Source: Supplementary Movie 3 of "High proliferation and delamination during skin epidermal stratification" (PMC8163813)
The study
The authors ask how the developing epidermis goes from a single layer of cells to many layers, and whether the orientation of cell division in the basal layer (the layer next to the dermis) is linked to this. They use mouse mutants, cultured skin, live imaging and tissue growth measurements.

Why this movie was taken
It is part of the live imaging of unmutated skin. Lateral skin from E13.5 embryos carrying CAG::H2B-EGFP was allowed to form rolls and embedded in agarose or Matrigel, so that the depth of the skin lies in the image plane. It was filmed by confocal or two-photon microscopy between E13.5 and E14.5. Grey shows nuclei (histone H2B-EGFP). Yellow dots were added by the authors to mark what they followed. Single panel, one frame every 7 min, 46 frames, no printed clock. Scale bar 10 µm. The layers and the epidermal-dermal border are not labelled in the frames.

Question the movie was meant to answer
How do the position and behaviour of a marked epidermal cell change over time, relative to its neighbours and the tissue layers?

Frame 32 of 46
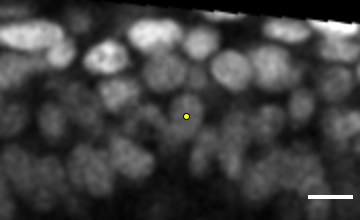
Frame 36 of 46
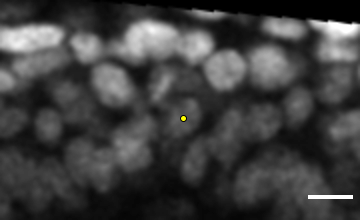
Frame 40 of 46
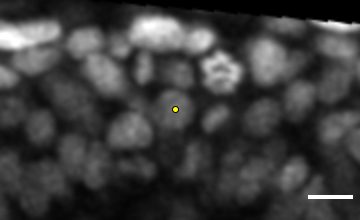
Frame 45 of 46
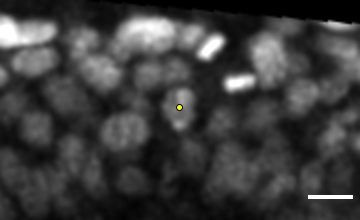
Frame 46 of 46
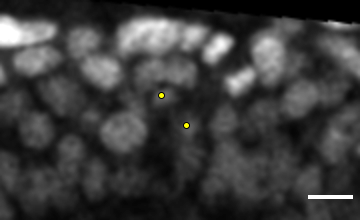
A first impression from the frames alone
The same field may also contain the other route upward: a near-basal cell whose division carries one chromatin set up to the marked cell's tier. In the frames, this nucleus is mottled at 37, then a band lying nearly parallel to the surface at 38, then an oblique band at 39. By 40 a shorter compact bar sits about 4 µm nearer the surface and about 3 µm sideways, and by 42 it has decondensed at the marked cell's tier. The shift runs roughly across the band, which is the direction an anaphase set would travel. Inference: one daughter moved up along an oblique-to-perpendicular spindle. The marked cell reached that tier in interphase, so two supply routes could operate within about 25 µm and 5 h. The deeper sister is not resolved.

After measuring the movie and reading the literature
Neighbour cell divides, sending one daughter upward
Beside the cell the authors marked, one other skin cell divides at a steep angle and leaves one daughter level with the marked cell and probably the other about 10 micrometres deeper, but whether the dividing cell was attached to the bottom of the skin cannot be told.

What could not be tested comes first: whether the dividing neighbour was attached to the basement membrane. Only nuclei are labelled, one plane is supplied, and the cell cannot be followed back before about frame 33. The claim that a basal division supplied the upper tier is therefore open.

The division itself is seen, once, in this one movie. A mottled nucleus becomes a chromosome plate in frame 38, tilts by about 30° in frame 39, and in frame 40 gives way to a shorter bar 4.8 µm nearer the surface and 2.6 µm to the side. The field hardly moves. The bar rounds into a nucleus at the marked cell's level and stays there through frame 44, 28 min later. It carries about half the plate's signal.

The reader thought the deeper sister was missing. It is probably visible: a spot empty in frames 38-39 holds a compact body from frame 40. The pair is 9.65 µm apart with its midpoint 0.7 µm from the plate. The authors' two marked pairs are 9.8 and 10.7 µm apart. By chance a new body would fall there in about 0.5-4% of frames. Against it, the body is dim, 43% of its partner at first and 86% one frame later, and 1.5 µm from the exact mirror point. I put sisterhood at 80%.

By eye from the border drawn in Fig. 5c, the plate sits about 14-15 µm above the dermis, close to the height of the delaminated cell; the two marked basal mothers divide about 5 and 8 µm above it. With two comparison cells and a hand-drawn line, a second-tier mother is favoured only at about 60%.

Either way the biology is ordinary for this paper. It counts outer daughters of perpendicular divisions that stay up (50 of 94) or return (44 of 94), and 46 cells that delaminate and divide. Its model in Fig. 7b draws oblique, perpendicular and suprabasal divisions beside delaminating cells at this age. Frame 41 is its 280 min panel, with both products unmarked. Later-stage work reports oblique divisions and clones from both routes, and newer work takes both as given. Supplementary Fig. 5 shows the rolls stained for layer markers but does not settle attachment.

What remains is one extra example, better resolved than the reader thought. Its mechanism and the daughters' fate are untested, and nothing here extends beyond this one cell.

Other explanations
1. Perpendicular division of a true basal cell whose nucleus rose for mitosis (the reader's reading): about 35%. For: nuclei at this x reached the lower edge in frames 28-32. Against: height above the drawn border. This concerns attachment and is compatible with the same division axis.
2. The deeper body is an unrelated nucleus entering focus and the true sister is in another plane: about 20%. For: it is dim and its blob response is 15 against 34; two other new blobs appear in frame 40. Against: timing and mirror position.
3. A shifting plate with no division, or drift: under 3%. Field shift is negligible, the bar is shorter than the plate and carries about half its signal.

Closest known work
Nearest: PMC8163813 (source, opened). Same explants, same division type and the delamination route, both counted and drawn side by side in Fig. 7b. Left as new: one unmarked division beside the marked cell.
PMC6959978 (opened, passages): live imaging at E16.5; 30-40% of anaphases are oblique and are corrected according to basal contact; 48% of wild-type clones assigned to delamination; says delamination drives early stratification and asymmetric division later. Differs: later stage, membrane label, no delamination seen live.
PMC13120672 (opened, passages): treats asymmetric division and delamination as the two established routes.
Abstracts only: PMC12331242 (proliferative intermediate suprabasal cells), PMC6592681 and PMC10115442 (oriented divisions).

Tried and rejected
Drift and repeated frames: rejected. 'Sister not resolved': replaced by a candidate in plane. Basal origin by backward tracking: failed before about frame 33. Automatic lower edge: too crude. Thresholded intensity did not halve (31,900 to 26,000), but a threshold keeps more of a compact bar; the fixed disc gives about half. The plate used a larger disc than the daughters, so this is approximate. Positive control for the blob detector: it finds all 4 marked daughters in Movies 1-2, but 1.5-1.6 µm from the dots, probably because the painted dot disturbs the signal, and with stronger lower sets (31 and 43) than the candidate here (15-16).

